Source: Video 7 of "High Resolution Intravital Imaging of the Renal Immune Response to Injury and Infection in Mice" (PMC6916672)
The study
The authors hold the exposed kidney of a living, anaesthetised mouse still under a gentle vacuum window and film immune cells in the superficial cortex by confocal microscopy, in unchallenged kidney and after local injury or bacterial infection.

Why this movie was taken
It is the sterile-injury test, with no bacteria. The kidney of a CX3CR1+/GFP mouse was over-exposed to a fluorescence lamp at maximum intensity to damage a large area. Single panel. Green: GFP in CX3CR1-positive mononuclear phagocytes (resident macrophage-like cells). Cyan: neutrophils, labelled by injected anti-Ly6G antibody. Magenta: platelets, labelled by anti-CD41, used to visualise blood flow. Each image is a projection of a 51.7 µm deep stack; twenty stacks were taken 5 min apart. The printed clock (h:min:s, upper right) runs from 00:00:00 to 01:30:15. The file has many more frames than time points, and some carry text overlays. Scale bar 50 µm.

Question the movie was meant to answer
How do neutrophils, resident mononuclear phagocytes and platelets each behave over time in kidney cortex after light-induced injury, if they change at all?

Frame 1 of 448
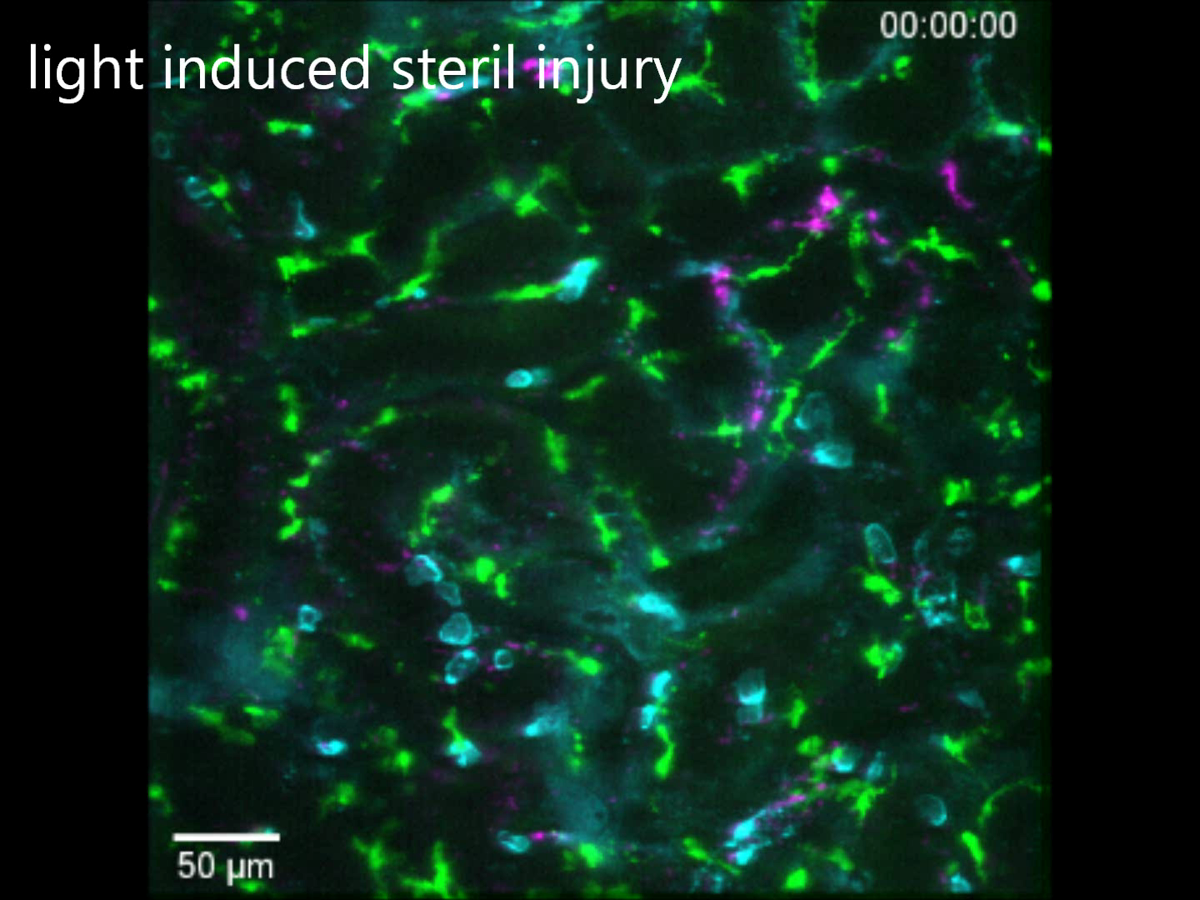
The superficial kidney cortex is packed with tubules, the unlabelled dark profiles here, separated by thin interstitium and peritubular capillaries. CX3CR1-GFP mononuclear phagocytes occupy that interstitium, and their stellate or stretched bodies trace the tubule borders, with processes reaching along the basal sides. In healthy kidney such cells survey the tubules and capillaries largely from fixed positions, while platelets and a few neutrophils pass through in the blood. Intense light probably injures cells through heat and reactive oxygen species. The damaged cells would then release danger signals without any microbe present, so the movie tests whether these alone recruit neutrophils, mobilise resident phagocytes or disturb flow.

At clock zero, a few dozen Ly6G-positive neutrophils are already scattered through the field, some singly and some in small groups. Many are rounded with antibody outlining their surface, and others are elongated, perhaps squeezed within capillaries. They may be early responders or cells held in the microvasculature, since no pre-injury frame is shown and the delay after exposure is not given. CD41 signal marks narrow capillary-like tracks and a few denser patches between tubules. Those patches could be platelets in transit or small adherent aggregates, and one stack cannot separate them. The phagocyte network looks intact, with no obvious gathering around a single focus.

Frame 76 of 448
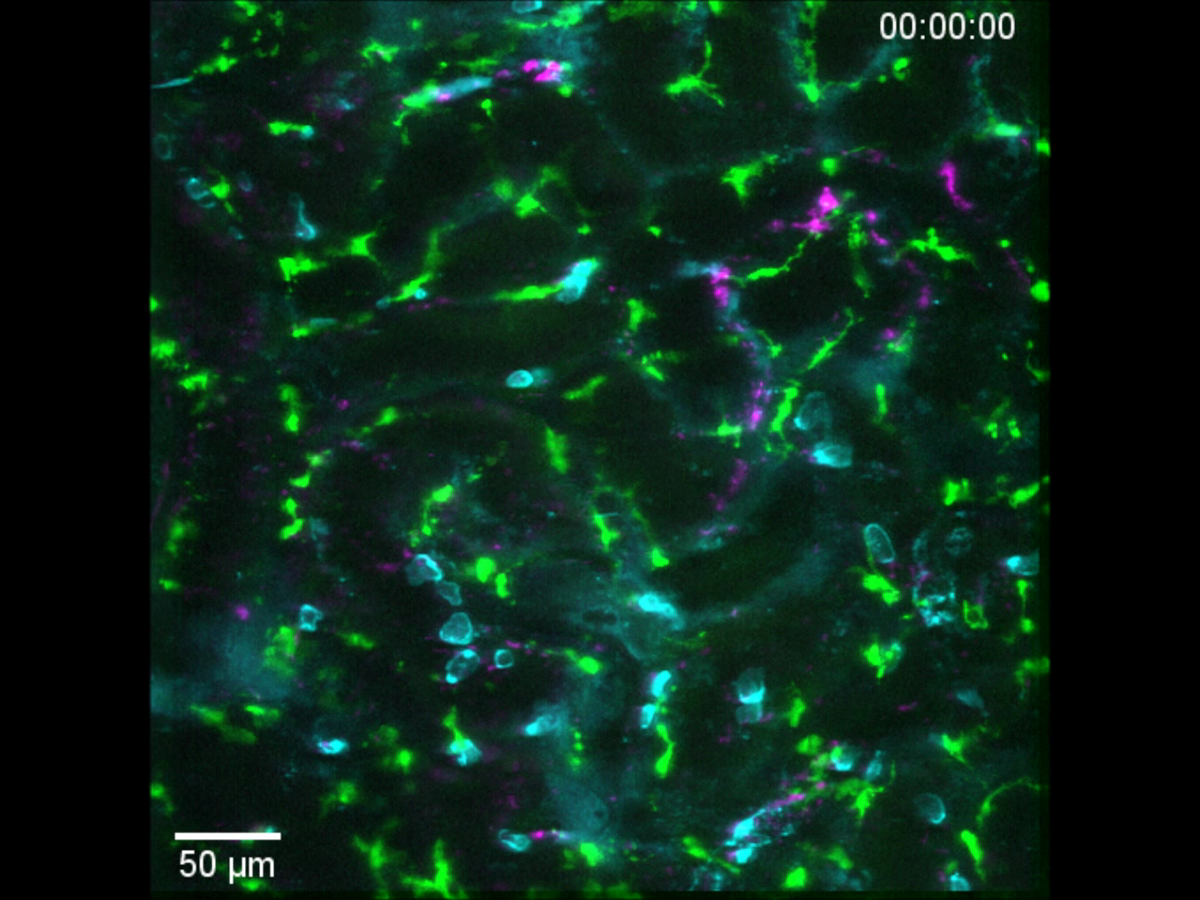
The kidney has had no time to respond: the clock still reads zero, and every neutrophil, phagocyte and platelet patch keeps its position and shape because the same stack is being held. This stillness therefore says nothing about whether the cells are arrested or blood flow has stopped.

What is new is the authors' placement of the damaged area, beside a pair of neutrophils and reaching toward the neutrophil group further along that side, though no boundary is drawn. Neutrophils also lie well away from it, so at this first stack they are not confined to the labelled injury. Around it the CX3CR1-GFP phagocytes remain bright and elongated or branched, which suggests that many survived the exposure with their membranes intact. Beaded CD41 signal follows nearby capillary-like paths, so some platelets reached these vessels. If danger signals from damaged cells guide recruitment, later stacks should show neutrophils accumulating here more than elsewhere.

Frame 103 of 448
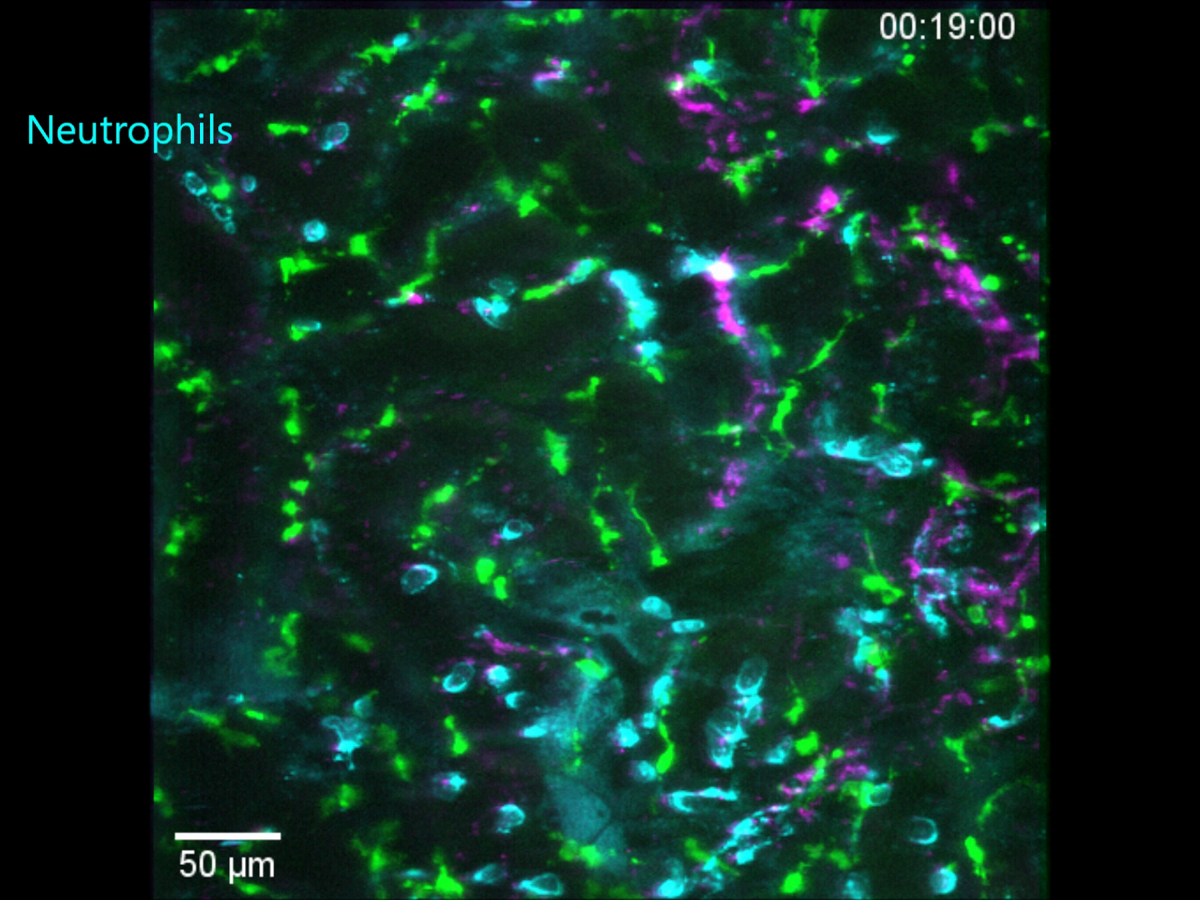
Neutrophils are entering and redistributing within the injured cortex. Over 19 minutes more Ly6G-positive cells appear, especially among the lower tubules. Their positions and shapes change from stack to stack, and several now lie stretched in a cluster beside the marked damage. Neutrophils also gather elsewhere, so recruitment is not confined to that spot. Endothelium activated by danger signals probably captures them from blood, but these projections cannot show whether they have left the capillaries.

Platelets build up too: CD41 fills a vessel near the damaged side by about 9 minutes and stays, then spreads through a nearby capillary tangle by about 14. This persistence favours adhesion or stalled flow over simple transit. At one capillary junction, platelet and neutrophil signals overlap from about 9 minutes onward, possibly an intravascular aggregate, although projection can superimpose separate cells.

Most CX3CR1-GFP bodies stay in place, consistent with local surveillance. Beside the damage, however, some branched phagocytes are breaking into beads: separate GFP pieces rise from about 37 to 53 there but hardly change on the far side. Light injury to the phagocytes themselves is a likely cause.

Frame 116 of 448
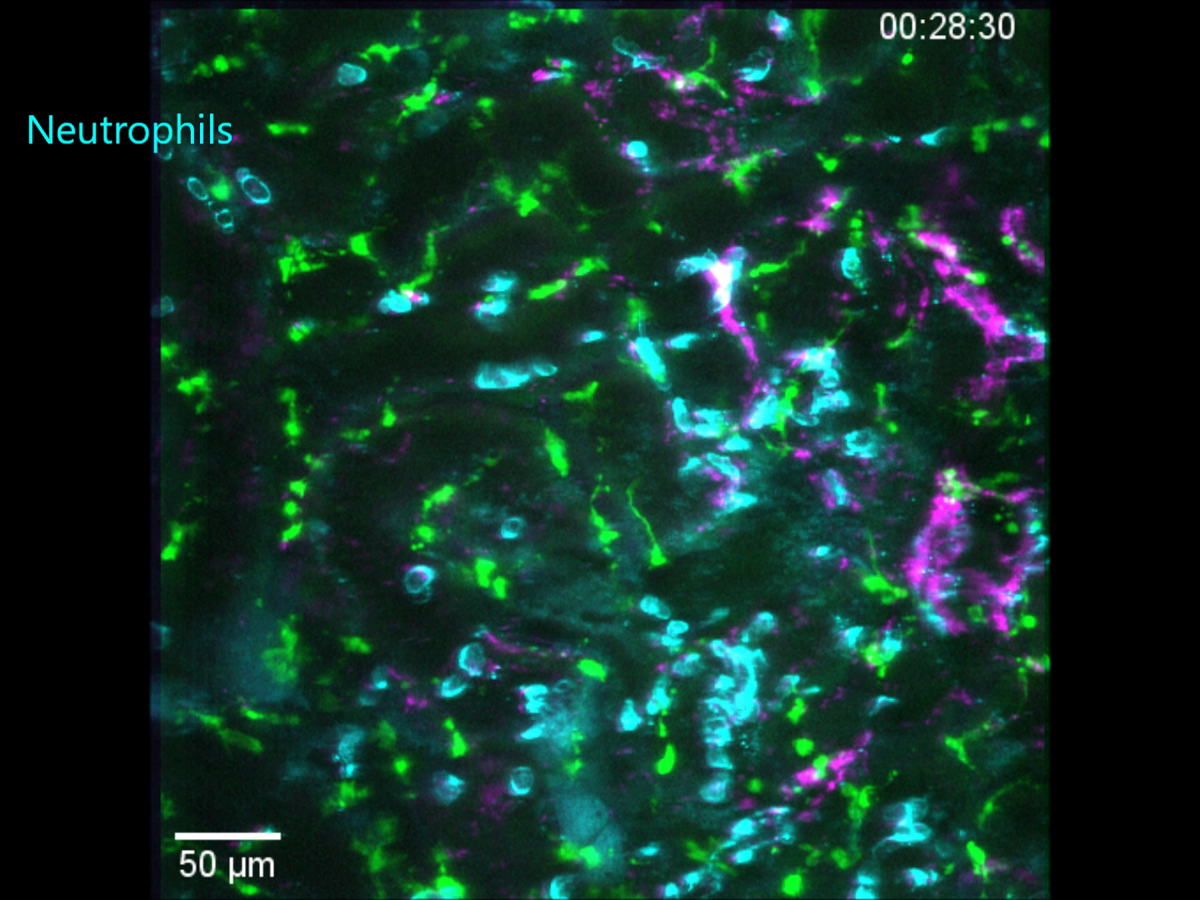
Neutrophil recruitment is now focusing into dense local clusters. The stretched group beside the marked damage has broken up by about 24 minutes, while neutrophils gather around a nearby stationary CX3CR1-GFP phagocyte. By 28 minutes they are packed around it and along the adjoining tubule edges. A second cluster among the lower tubules also becomes denser. This resembles early swarming, which in other tissues is amplified by signals such as leukotriene B4 from the clustering neutrophils [PMC7372224]. Trapping in obstructed capillaries could also contribute. The neutrophils follow tubule borders and largely spare the interiors, as expected for cells in peritubular capillaries or interstitium.

Platelet CD41 signal thickens steadily from 19 to 28 minutes around the capillary tangle, and the earlier vessel deposits also grow, strengthening the case for adherent aggregates. Most phagocytes still hold position, including the one within the cluster; whether it attracts neutrophils or merely shares their niche is unresolved. Beside the platelet-filled vessel, though, a branched phagocyte is losing its continuous processes and becoming beaded.

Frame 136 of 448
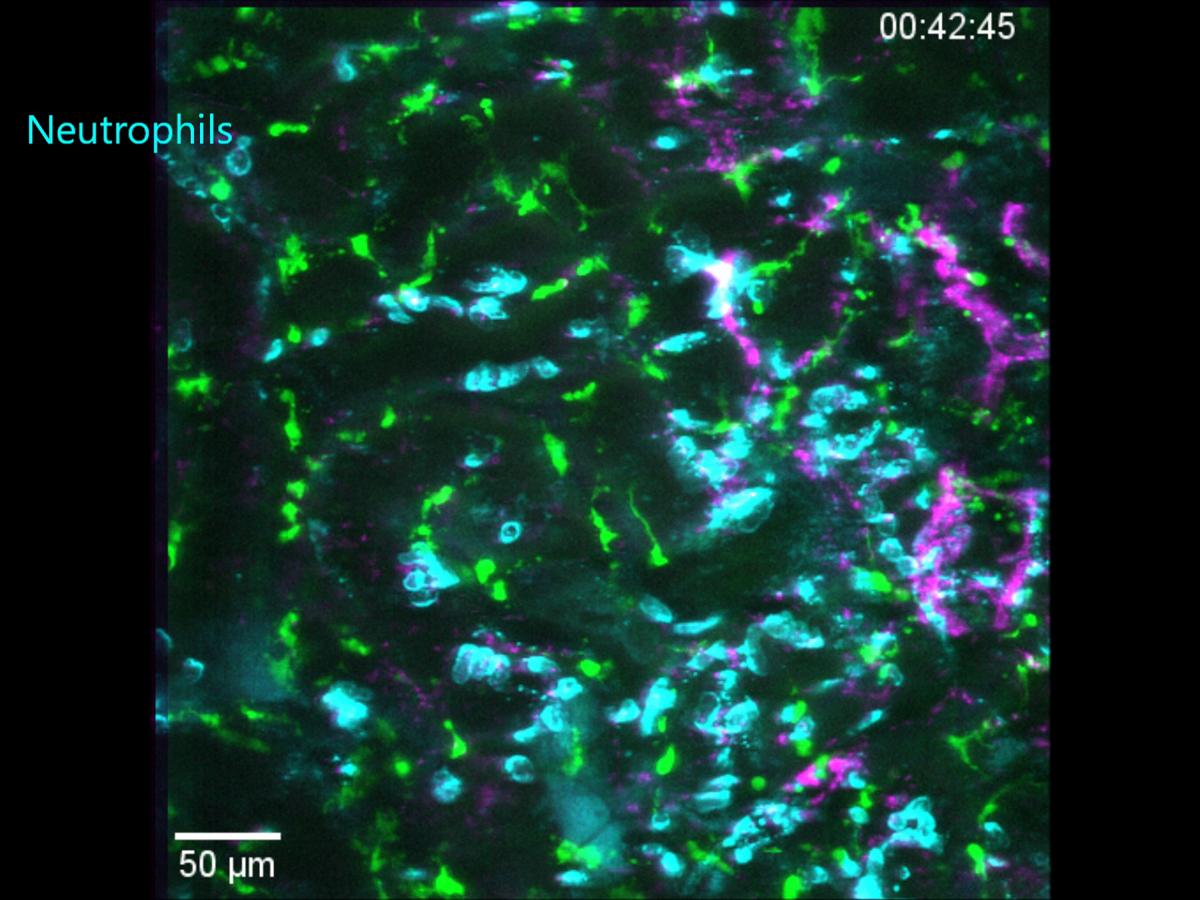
Neutrophil recruitment is still building, but the clusters keep regrouping rather than condensing on one centre. By 33 minutes the cells packed around the stationary CX3CR1-GFP phagocyte have largely shifted into two groups flanking it. This weakens the earlier hint that this phagocyte was the focus. The dense column among the lower tubules opens into a ring-like group by 33 minutes, then loosens as neutrophils extend around the large tubule between the clusters, still mostly sparing its interior. New groups form where only single cells or pairs lay, so the attracting signal reaches well beyond the label, yet the cortex farthest from it stays nearly empty. Five-minute gaps cannot separate crawling from fresh arrivals.

Platelet growth in the large deposits slows after 33 minutes, while fine CD41 grains keep increasing among the central and lower neutrophils, partly hidden beneath bright Ly6G. Neutrophils thicken around the platelet-rich capillary junction, perhaps held by adherent platelets through P-selectin or by blocked flow, and platelets may help hold the other clusters too. Most phagocytes, including those with long processes beside the tubule, remain in place, but those nearest the damage stay beaded.

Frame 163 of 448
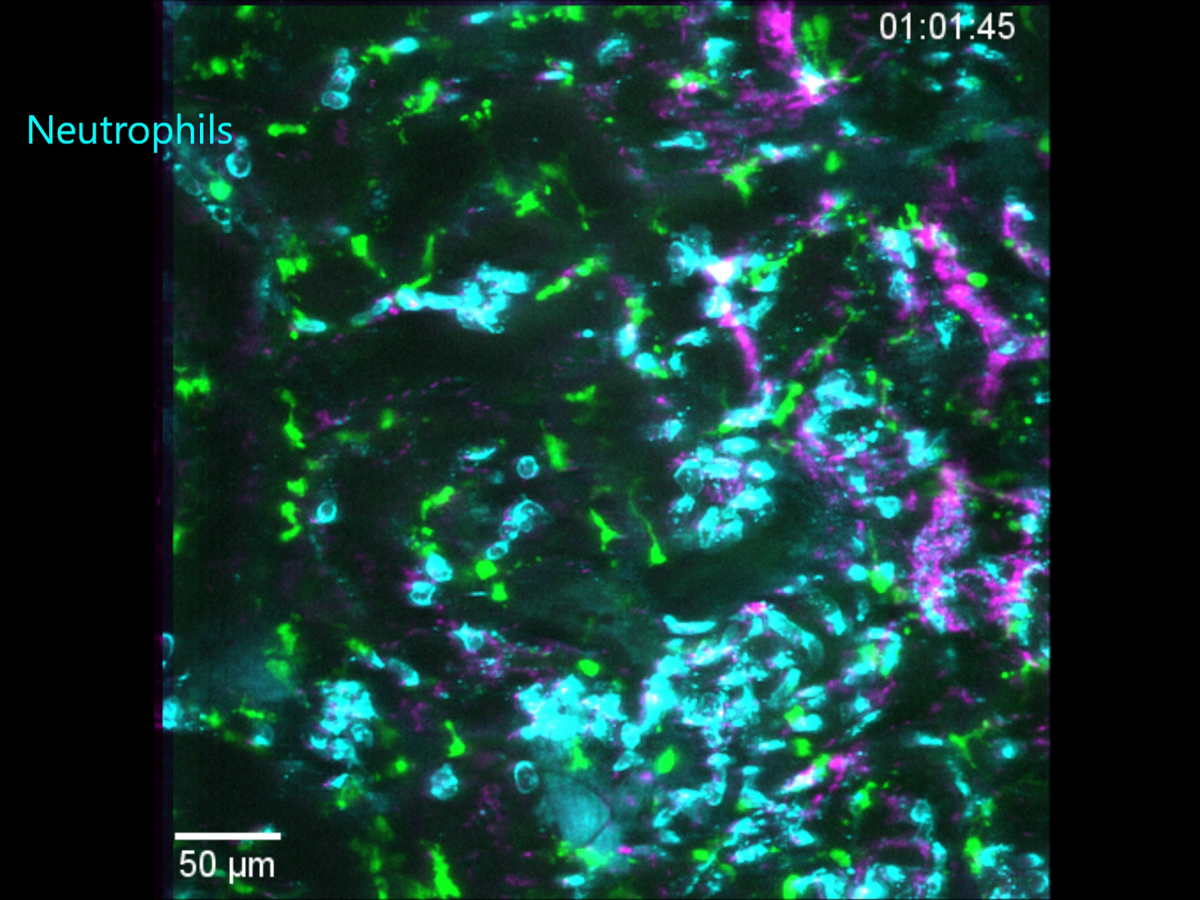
Neutrophil recruitment now outpaces dispersal, and separate groups fuse into larger swarms. Among the lower tubules, neighbouring clusters join into a nearly continuous band between 47 and 52 minutes, then stay dense. A looser patch to one side also grows, and upper groups coalesce. The cells remain mobile: a file of neutrophils between two tubules has almost gone by 47 minutes, either crawling to the adjacent cluster or re-entering flow. Such growth fits neutrophils amplifying their own recruitment, though trapping in poorly perfused capillaries could add to it. The large tubule's interior is still mostly spared.

Platelets also keep accumulating: CD41 fills another vessel at the field's edge from 47 minutes and thickens by 52, with neutrophils at its end by 61. Fine CD41 grains increase within the lower and central swarms over the same period. Older deposits persist, but the capillary tangle turns more granular and mixed with Ly6G signal, perhaps a remodelling platelet–neutrophil aggregate. The long-process pair and many other CX3CR1-GFP phagocytes hold position even beside the swarms, while beaded GFP remnants persist beside the damage.

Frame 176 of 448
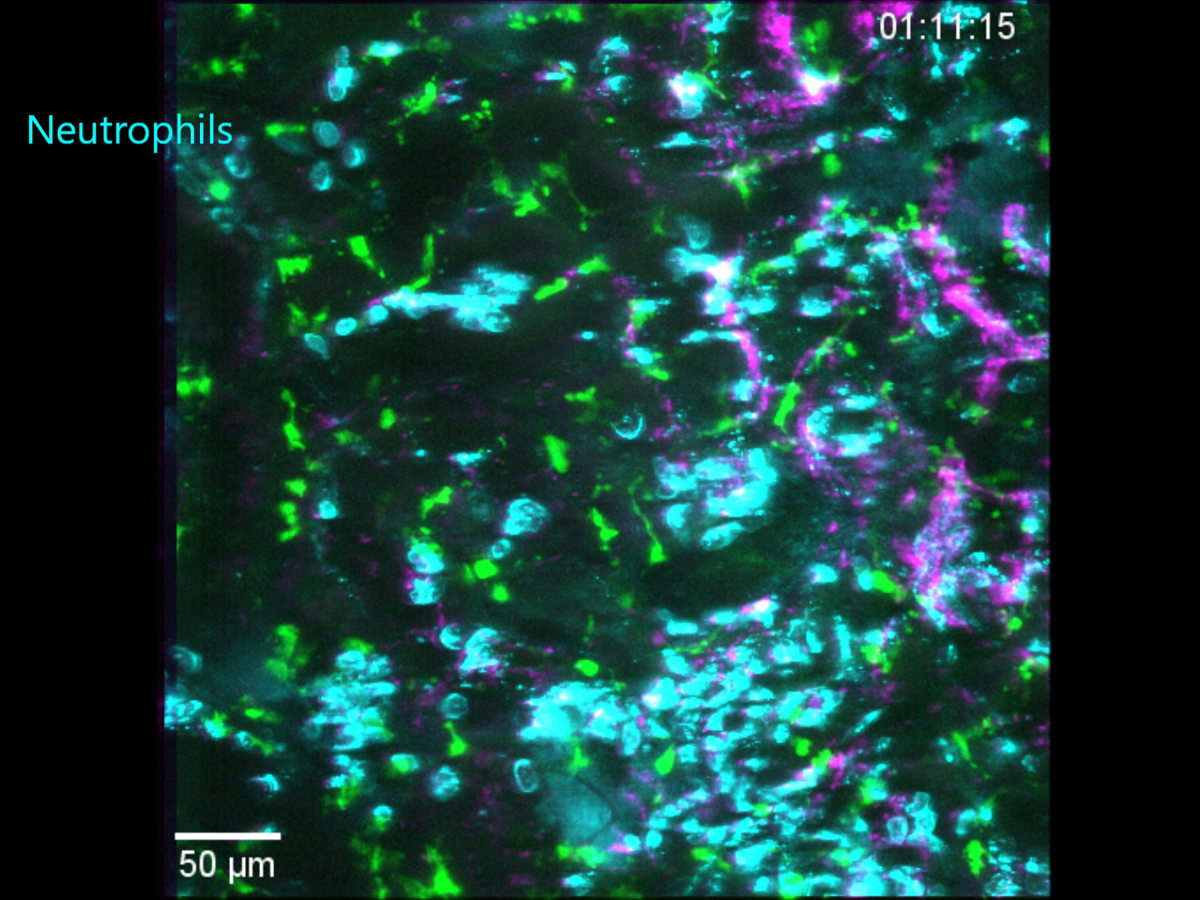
The main neutrophil swarm is spreading outward as well as filling in. Among the lower tubules, Ly6G-positive cells that curved in arcs along a tubule at 61 minutes have left that arrangement by 66. By 71 minutes many closely spaced cells cover a broader area, consistent with continued recruitment plus local crawling. The central cluster instead tightens from distinguishable cells into a nearly continuous mass, so neighbouring swarms are at different stages. A small group also gathers far from the marked damage. Neutrophils still ring a nearby tubule-like profile without filling it.

The large platelet deposits hold nearly steady, while scattered CD41 grains still increase slightly within the spreading lower swarm, so platelets accompany it in small amounts. Many CX3CR1-GFP phagocytes keep their places, including the long-process pair. A round GFP cell that had rested on the platelet-filled vessel since about 9 minutes is all but gone by 66. It was possibly a mobile monocyte: CX3CR1-GFP also marks blood monocytes, and in kidney cortex danger signals can make endothelium retain them [PMC3898614]. A rounded fragment of a damaged phagocyte is the alternative.

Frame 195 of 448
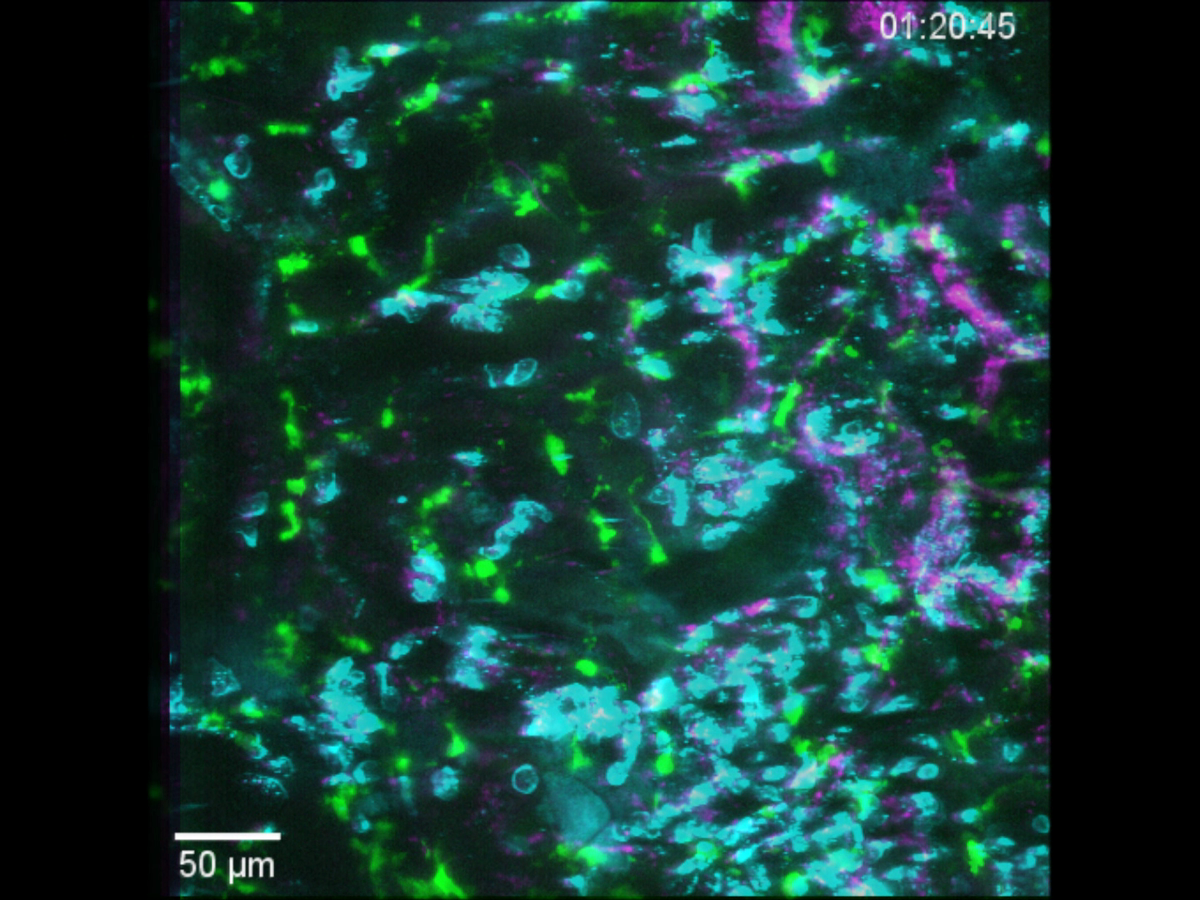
Neutrophils are still reorganising within the swarms, with no clear sign of resolution. Between 71 and 76 minutes the bright mass at the side of the lower swarm links more tightly to it. By 81 minutes that swarm has a more irregular, open texture, and a curved neutrophil column extends from the mass along a neighbouring tubule. The cells probably crawl along cues within the swarm, although a small depth shift could add to the change in packing. The overall dimming in this last frame comes from the start of a video dissolve, not from neutrophil loss.

Looser groups away from the main swarm also change: new rounded cells appear beneath the upper cluster, so single neutrophils are still moving or arriving. The large tubule's interior remains mostly spared.

CD41 holds within a few percent in the diagonal vessel and tangle, and the capillary below the junction thins only slightly. Fine platelet signal still increases within the lower swarm, so there is no net platelet loss. Phagocytes, including the long-process pair, largely hold position, apart from the beaded ones beside the damage.

